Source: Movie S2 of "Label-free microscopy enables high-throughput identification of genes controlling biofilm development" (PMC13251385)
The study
The authors film bacterial cultures growing in microtiter wells with low-magnification brightfield microscopy, without stains, fluorescent probes or washing, and use image analysis to measure biofilm over time in several species.

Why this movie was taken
It is part of the basic description of the method in Vibrio cholerae. The strain carries a chromosomal Pbad-vpvC W240R construct, an arabinose-inducible, constitutively active diguanylate cyclase; here it is induced with 0.1% arabinose. A companion movie shows the same strain uninduced. A dilute culture (about 10,000 cells/mL by the general protocol) was grown without shaking in minimal medium at 30°C and viewed at the bottom of the well (the solid-liquid interface), apparently with a 10x objective. Single greyscale panel, no fluorescent marker: contrast comes from cells and matrix, and areas that scatter more light look darker. Background brightness is normalised for display, so overall grey level is not a measure of growth. One frame every 30 min, printed clock 0 to 23 h. Scale bar 200 µm.

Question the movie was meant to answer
What happens over time at the bottom of the well when this strain is grown with the inducer?

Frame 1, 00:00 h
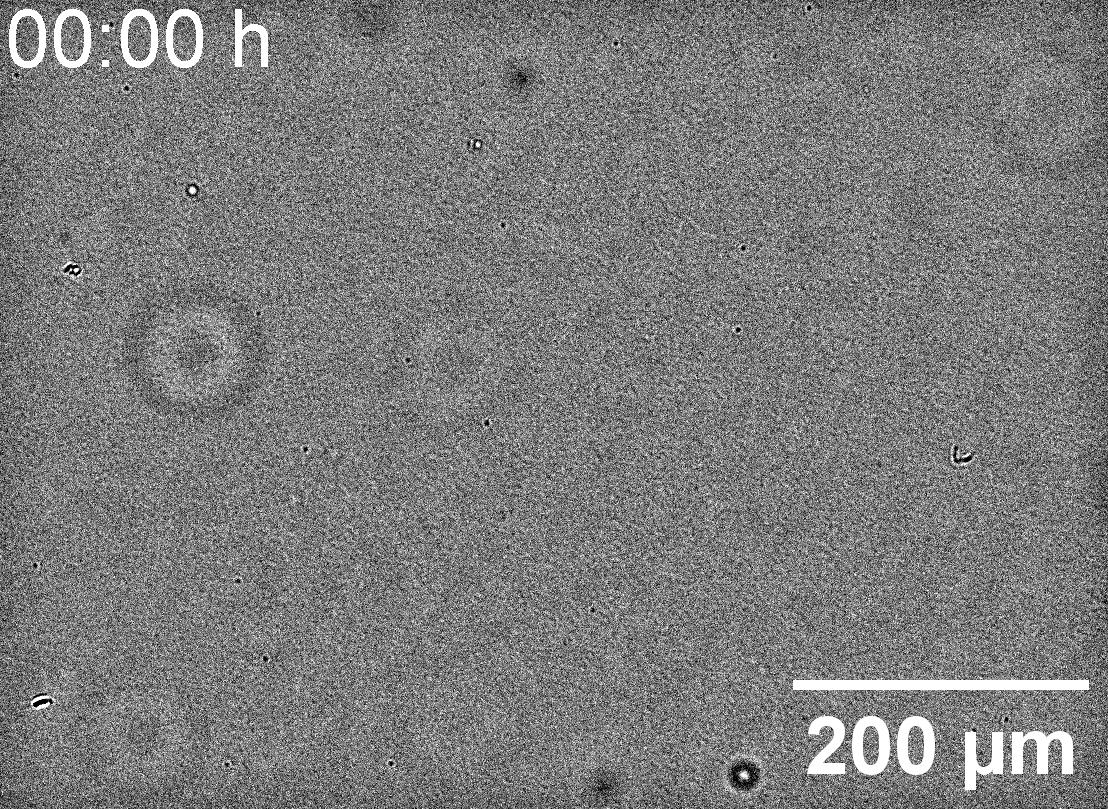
The system is a founding population of *Vibrio cholerae* at the floor of a well, where single cells can attach and grow into biofilm. In this species, cyclic di-GMP governs that choice: from other work, high levels act through VpsR and VpsT to switch on Vibrio polysaccharide and the matrix proteins RbmA, RbmC and Bap1, while flagellar motility falls. The matrix holds daughter cells to each other and to the surface, so a founder can build a clonal cluster. Normally, quorum sensing and starvation signals later lower this programme and cells disperse (PMC7768729). Here arabinose induces VpvC W240R, a cyclase that keeps making cyclic di-GMP, so the experiment asks what architecture and timing follow when the matrix signal is held on, and whether the biofilm can still disperse.

At 0 h there is no biofilm: the surface is almost bare, with no clusters that scatter light. About twenty isolated dark specks, each a few micrometres across, could be founder cells, but debris or marks on the plastic would look alike at this magnification. An inoculum of about 10,000 cells/mL would put only some tens of cells above this field, depending on liquid depth, so if these are cells a good share have already reached the floor. The larger refractile bodies and blurred rings are probably debris. Cyclase induction and matrix production cannot be seen yet.

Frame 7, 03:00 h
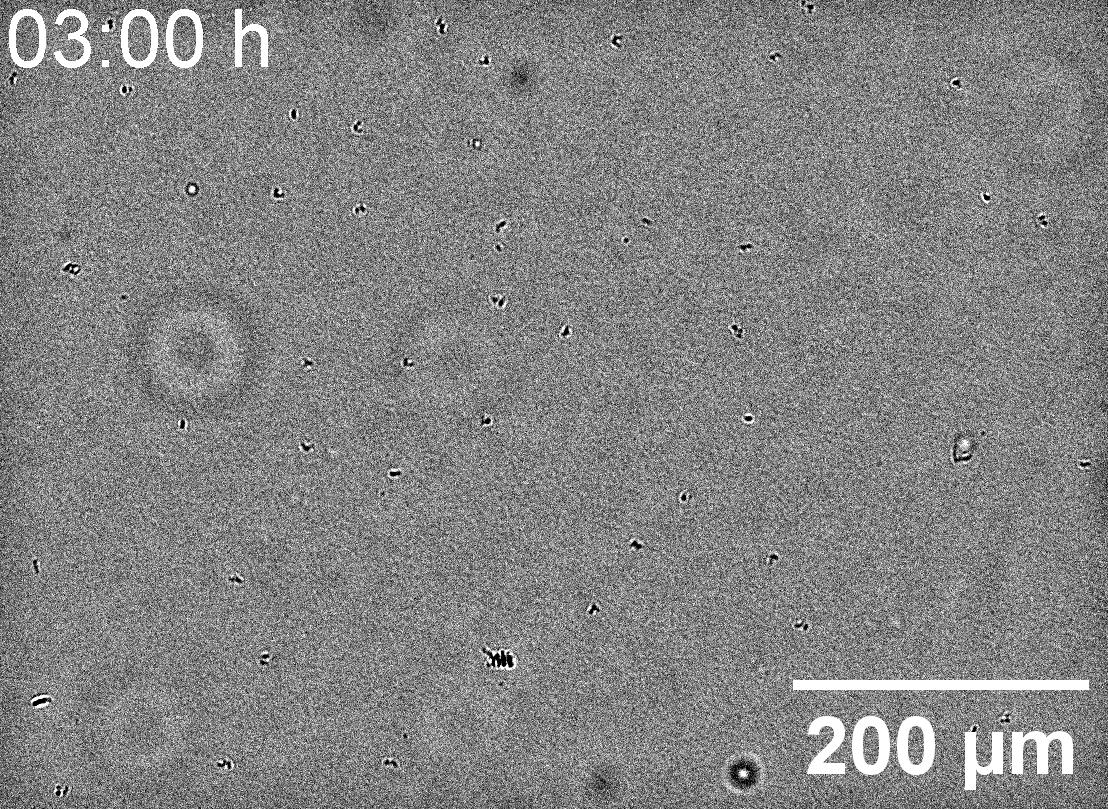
The surface is being colonised in two ways at once: cells arrive from the liquid, and those already attached grow in place. Most specks present at 0 h held their positions and became longer, bent or two-lobed bodies, which confirms that they were founder cells rather than debris. Each now probably holds only two to four cells, so growth has been modest, perhaps because of lag in minimal medium. Occupied sites have risen from about twenty to between forty and fifty. The largest step came in the first half hour and arrivals then slowed, as expected when a small pool of suspended cells settles out.

The largest cluster was not built from one cell here: it was absent at 0 h and appeared by 0.5 h already as a clump, probably a settled aggregate. It then widened to about 20 µm as a row of side-by-side cells, as expected if its cells are dividing.

Daughters staying beside their founders fits high cyclic di-GMP, with matrix adhesion and reduced motility, but the matrix itself is not visible, and attached cells without extra cyclase could look similar this early.

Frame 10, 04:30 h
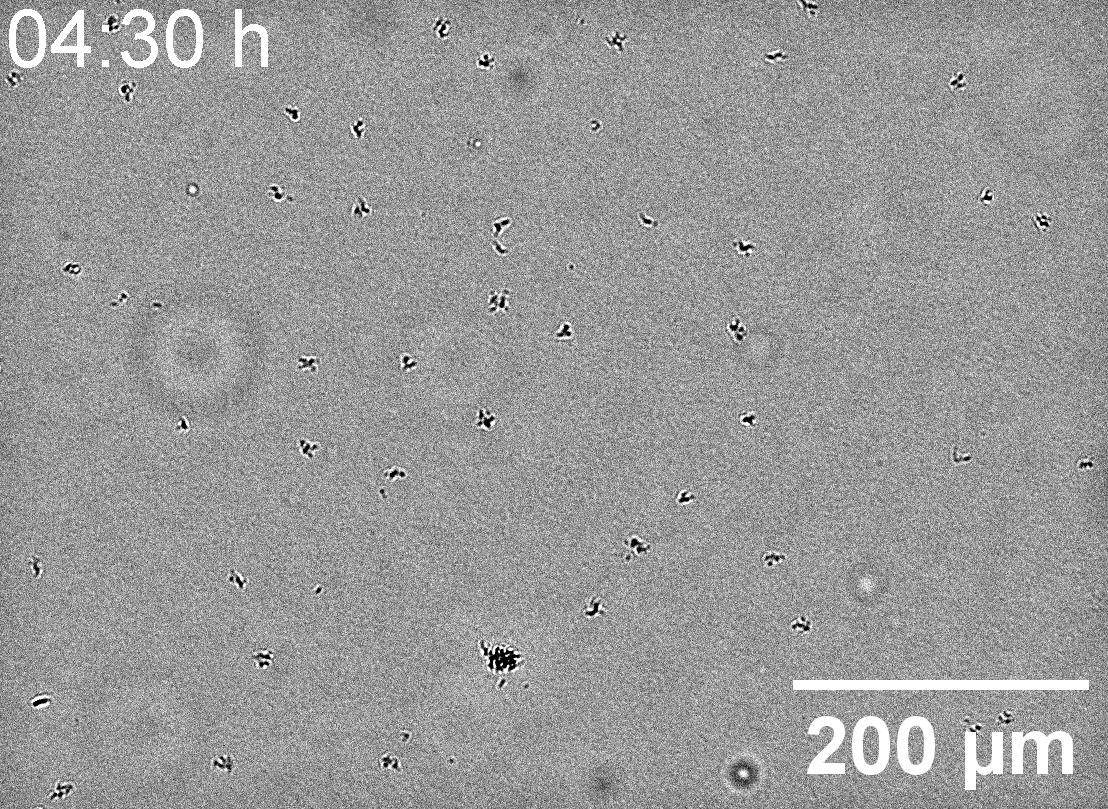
Growth in place has now overtaken arrival as the main source of surface biomass. Nearly every founder kept its site and became a branched group of several lobes, many about 10-13 µm across, each lobe probably a cell or a dividing pair. This looks like roughly one further doubling in 1.5 h, though single cells are barely resolved. Only a few small new specks settled, and one small speck between established groups disappeared from its site, so some early contacts are probably still reversible. A few bodies did not enlarge, including the long refractile one, and are probably debris.

The largest cluster filled in from a ridged row to a compact, rounded mass nearly 30 µm across. It is probably retaining daughters and may be starting to pile upward, but its height cannot be read here.

Daughters remaining packed at so many sites shows strong retention, but that cannot be credited to the cyclase. In the uninduced companion movie, the few founders also keep their daughters in small branched groups during these first hours. The clearest early difference there is that far fewer cells are attached, which could reflect weaker attachment but also chance or unequal seeding.

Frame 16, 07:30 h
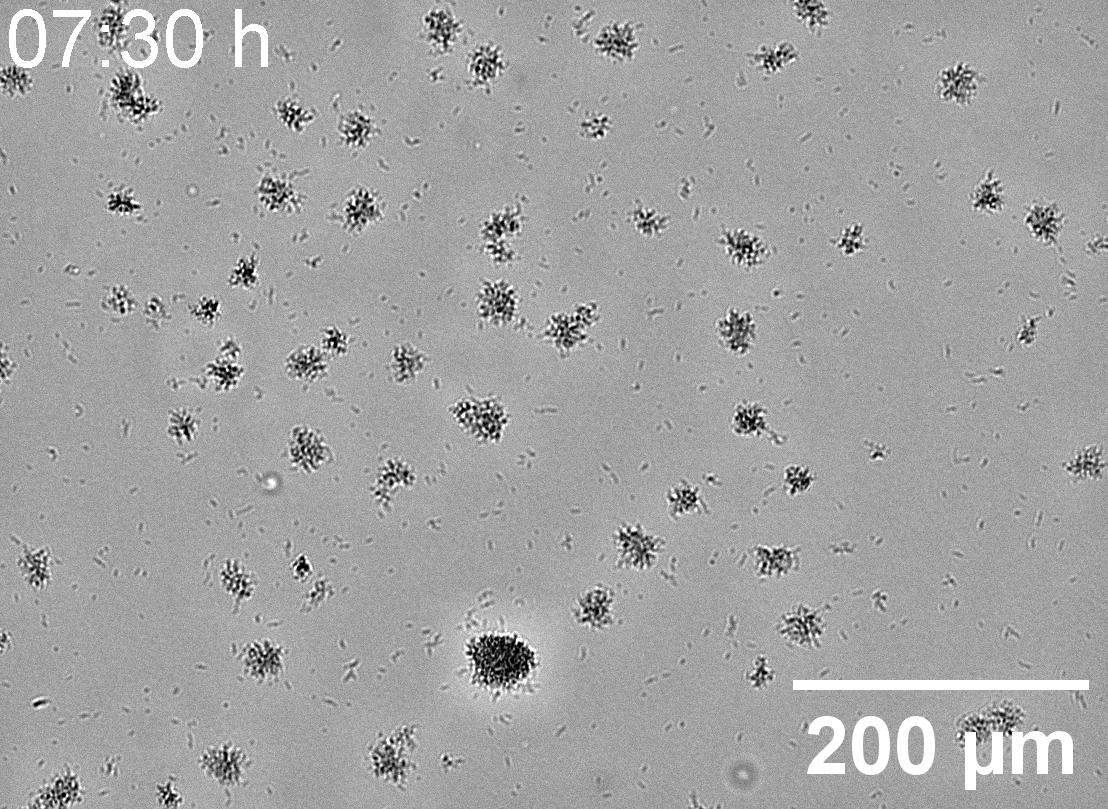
The attached colonies have entered fast, roughly exponential growth, while the liquid supplies a second wave of colonists. Nearly every founder group held its site and widened from about 10-13 µm to 25-35 µm, a six- to eight-fold gain in area or slightly more, or about one doubling per hour. So the earlier slowness was probably lag. Their spiky outlines show daughters being pushed outward yet held together, as matrix adhesion would do.

The largest cluster grew only to about 45 µm across, but became uniformly dark with a bright halo, so it is probably thickening upward, making area a poor measure of its growth.

From about 5:00-5:30, single cells and pairs appeared all over the bare surface, and the number of separate objects then rose from roughly 60 to more than 350 by 7:30. Their wide scatter suggests settling from a growing planktonic population, though shedding from colonies could contribute. Between 5:00 and 7:00 several compact clusters, many about 6-9 µm across, also appeared ready-made on previously empty surface, probably aggregates that formed in the liquid, as high cyclic di-GMP would favour. No established colony has dispersed.

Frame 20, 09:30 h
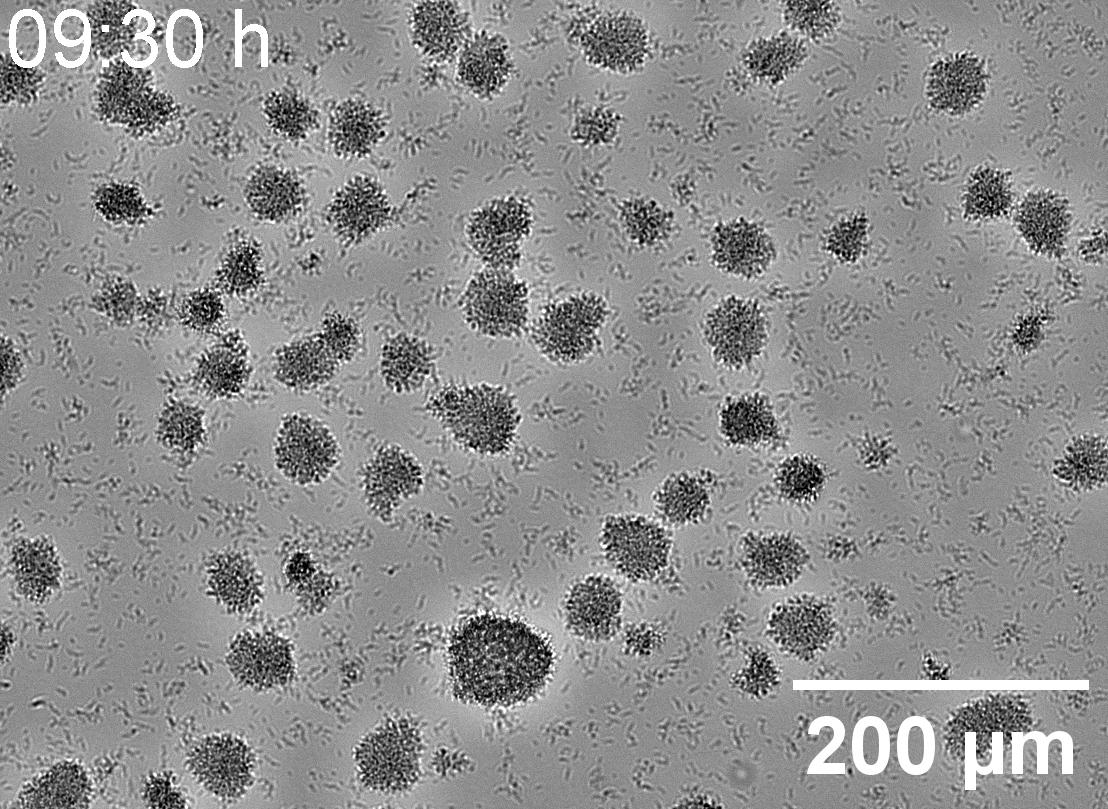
The attached colonies are shifting from branched, open groups to compact microcolonies, probably because daughters now fill the gaps and some are pushed upward. Many founder colonies held their sites and widened from about 30 to 40-45 µm, rounding off as notches between lobes closed. Their area roughly doubled in 2 h, against about one doubling per hour before. Since their interiors also became denser, this probably reflects growth into height more than slower division, though nutrient limitation could contribute. Touching neighbours have begun to join by expanding into each other.

The largest cluster sped up at its edge, from about 45-50 to 70 µm across, while its uniformly dark interior turned grainy. With no visible cavity or cell loss, that is probably an optical effect of thickness and focus rather than dispersal.

Between colonies, second-wave cells multiplied into loose chains and patches, from division in place plus continued settling. Their loose arrangement may simply reflect youth; matrix remains inferred.

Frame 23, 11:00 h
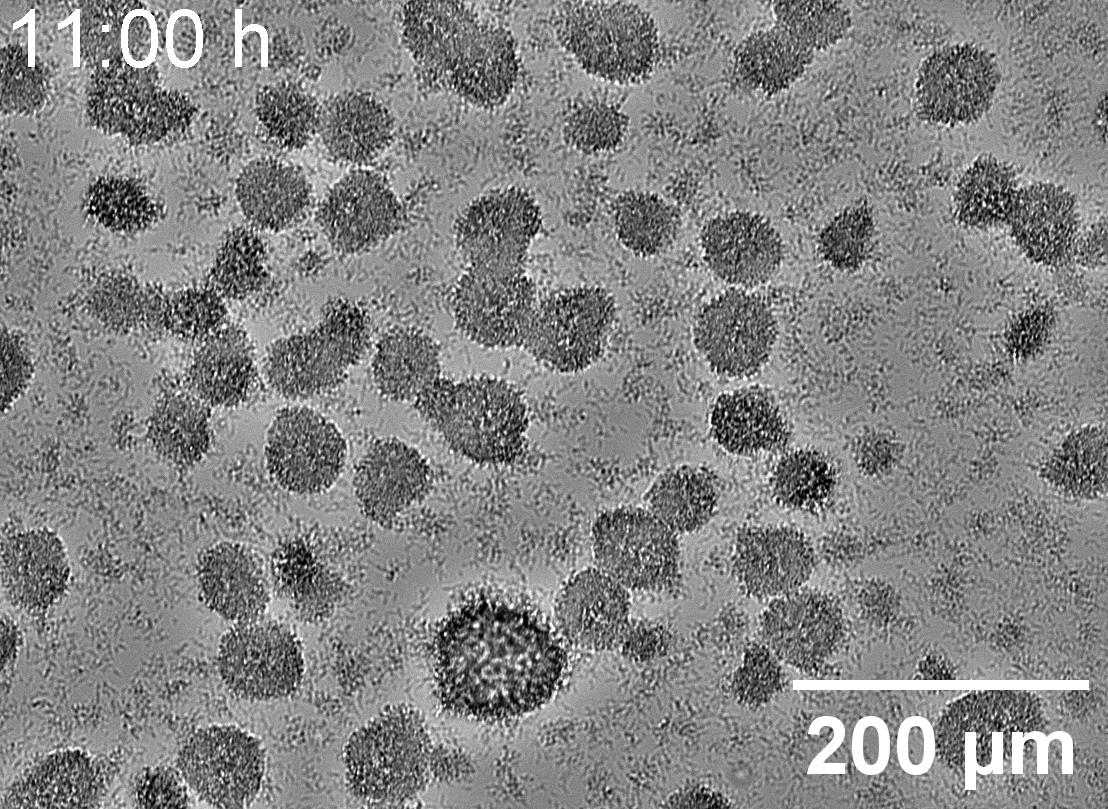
The microcolonies are now crowding into one another: their edges advance outward while their centres stay put, so contact comes from growth rather than from colonies moving together. Typical colonies widened from about 43 to 54 µm, roughly 1.6-fold in area over 1.5 h, close to the earlier pace. Several neighbours joined into chains, yet notches and rounded outlines persist, suggesting that matrix-bound cells are pushed against each other with little mixing, though lineages cannot be traced here.

The largest cluster widened from about 70 to 90 µm and gained a fuzzy fringe, probably new or out-of-focus cells at its sloping edge. Its coarser bright mottling remains consistent with thickness, and its continued expansion argues against dispersal. Some small colonies stayed darker than wider ones, so height probably varies independently of width.

Between colonies, second-wave cells thickened into hazy patches, through division and probably further settling; blurring of single cells may partly reflect focus or dense culture above.

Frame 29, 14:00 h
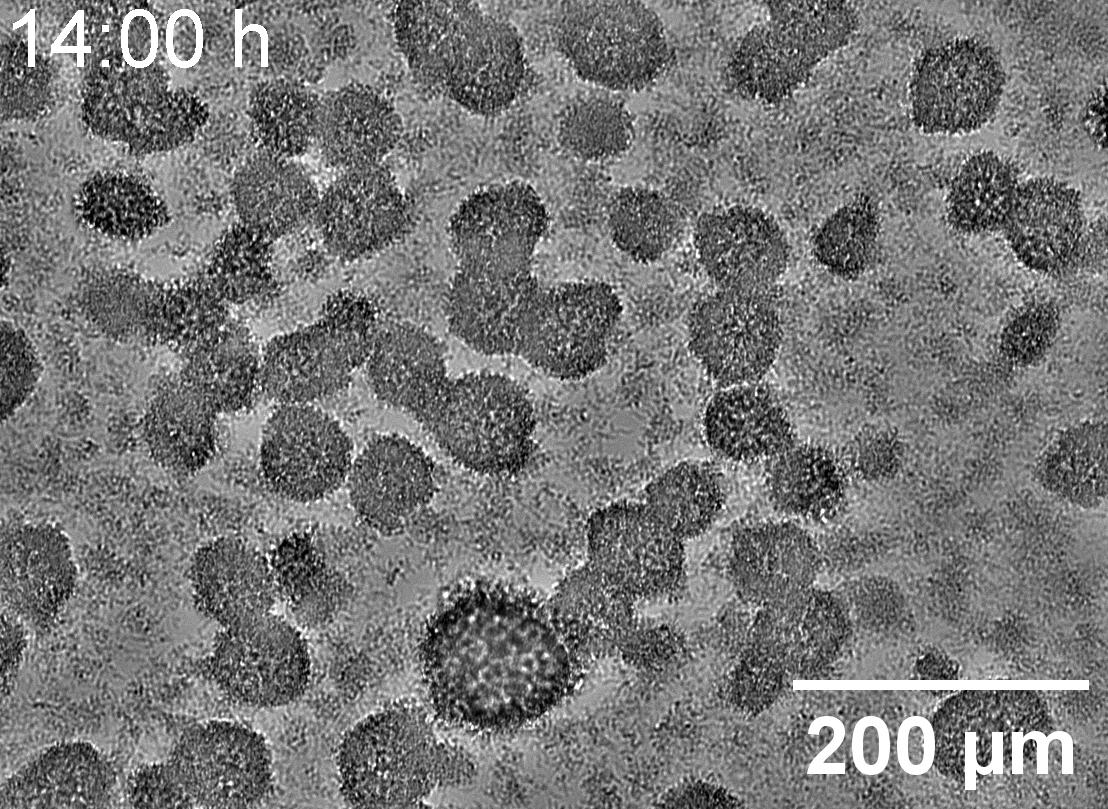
The biofilm is leaving its fast expansion phase, yet the colonies are holding together. Typical colonies widened only from about 54 to 62 µm, roughly 1.3-fold in area over 3 h, against 1.6-fold in the previous 1.5 h. Half of that gain came in the first half hour, and edges then only crept. Isolated colonies slowed along with crowded ones, so contact alone cannot explain it; a shared limit, probably nutrients or oxygen as the culture becomes dense, fits better. Growth into height could continue unseen.

The largest cluster followed the same course, to about 100 µm, and its fringe now meets the neighbouring colony. Other gaps also closed, but lobes remain distinct, consistent with matrix-bound cells mixing little.

No established colony shrank or hollowed out, and here the uninduced companion movie parts company: its colonies widen until 12:30, to about 57 µm for a large one, and then shrink to about 44 µm by 14:00. In other work, wild-type biofilms likewise disperse after their peak (PMC7768729). So persistence at this stage does depend on the inducer, as sustained cyclic di-GMP would predict.

Between colonies, most second-wave patches thickened and blurred, but a few early-settling sites became rounded colonies about 30 µm wide.

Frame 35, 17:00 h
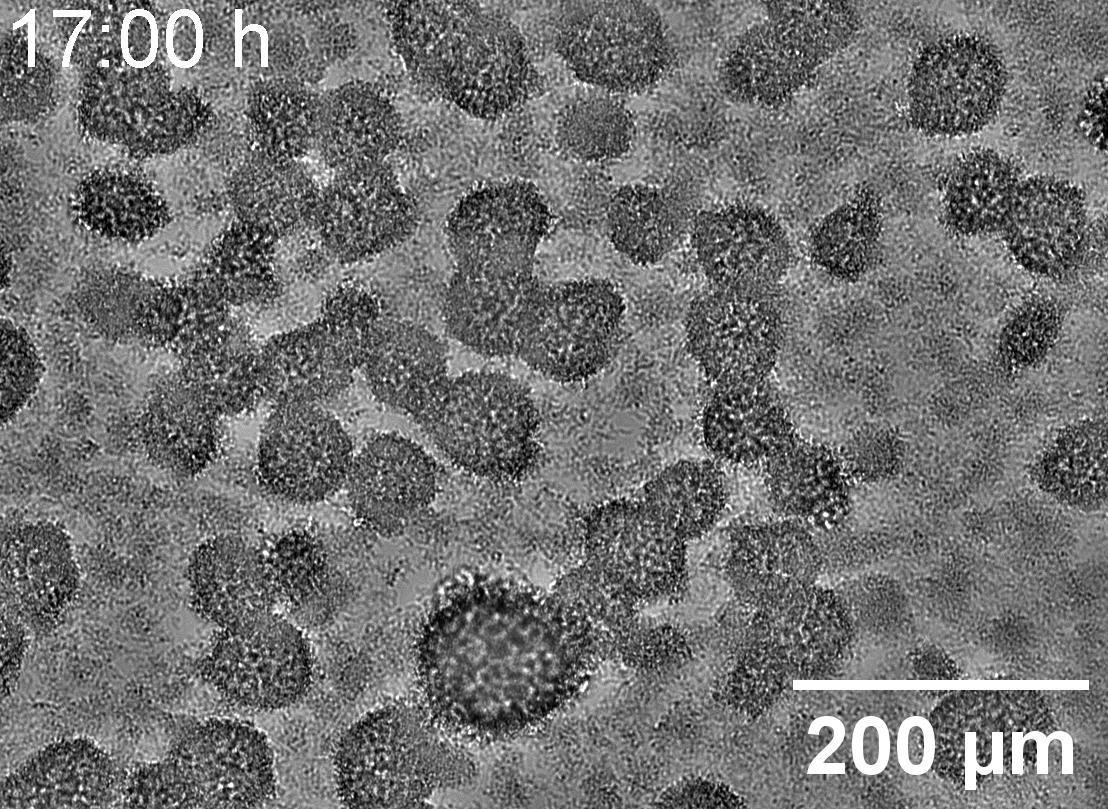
The biofilm is settling into a near-stationary state: colonies still creep outward, but far more slowly, and hold their sites and overall form. An isolated colony widened only from about 62 to 66 µm, roughly 1.1-fold in area over 3 h, against 1.3-fold in the previous 3 h. Free edges slowed along with crowded ones, which again favours a shared nutrient or oxygen limit. The remaining creep could be residual division, but also matrix secretion or swelling. It was enough to close, by 15:30, the narrow gap between stacked neighbours in a chain, whose lobes remain distinct.

Colony interiors kept the coarse speckle they had already acquired by 14:00, with little change in strength or darkness, so nothing here reports a large change in how cells are packed.

Edges did not retreat and no cavities opened, so net dispersal is not evident. Over the same hours the uninduced companion's colonies go on shrinking, a large one from about 44 to 34 µm, while its liquid becomes dense enough to blur the view. The induced colonies are therefore resisting a release that the same strain undergoes without arabinose. Between colonies, second-wave patches stayed in place and became more distinct from the bare surface around them.

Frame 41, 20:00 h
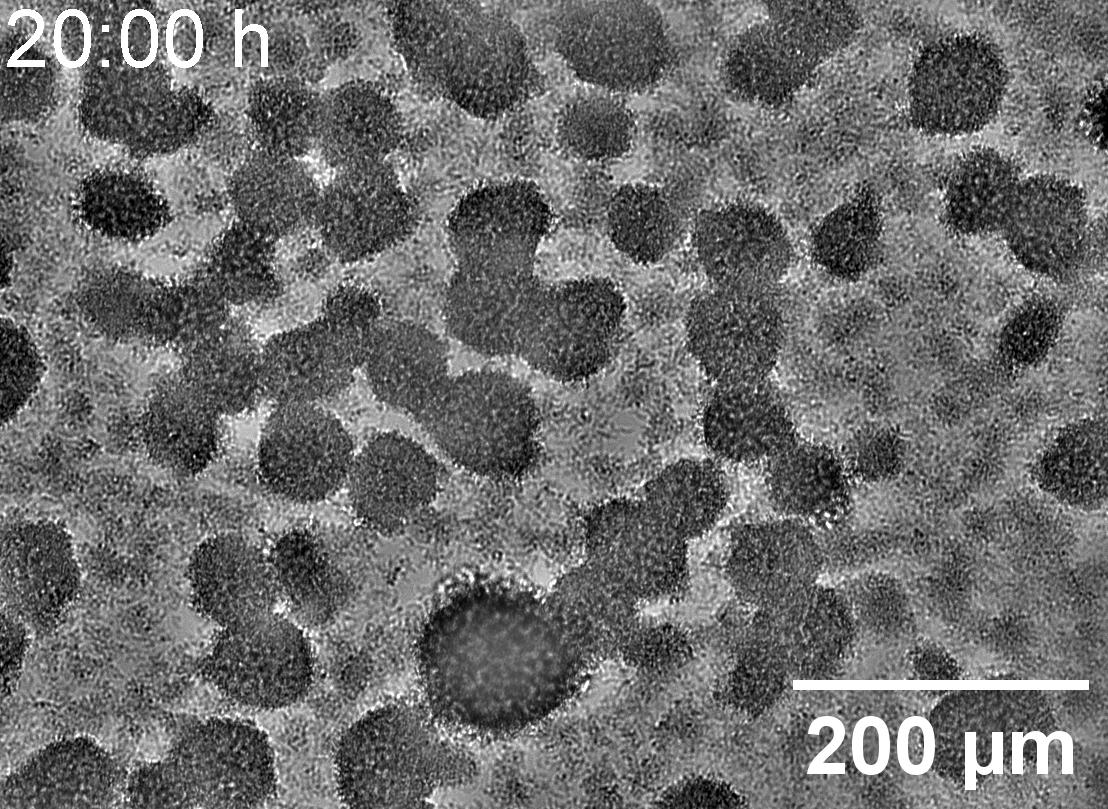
The biofilm has essentially stopped spreading and now persists as a stationary, attached community. An isolated colony stayed about 66 µm across, the largest cluster barely changed, and small gaps between joined colonies remained open, so even the residual creep has nearly ended. This fits the shared nutrient or oxygen limit proposed earlier.

Colony interiors did change: from about 18:00 their coarse speckle faded by roughly a third and they became about a fifth darker, leaving smoother masses. The surface between colonies kept its brightness and texture, so neither a denser culture above nor a general loss of focus explains this easily. Denser or thicker packing of cells and matrix would scatter light more diffusely and fits better, so the colonies may still be filling in or thickening after spreading has ended. A change in cell size or optical properties during starvation could look similar. The largest cluster's centre is smooth and paler than its rim, yet no open cavity formed.

No colony detached or visibly eroded, so net dispersal remains undetected, as expected if the induced cyclase sustains cyclic di-GMP. By 20 h the larger uninduced colonies in the companion movie are down to roughly half their peak width.

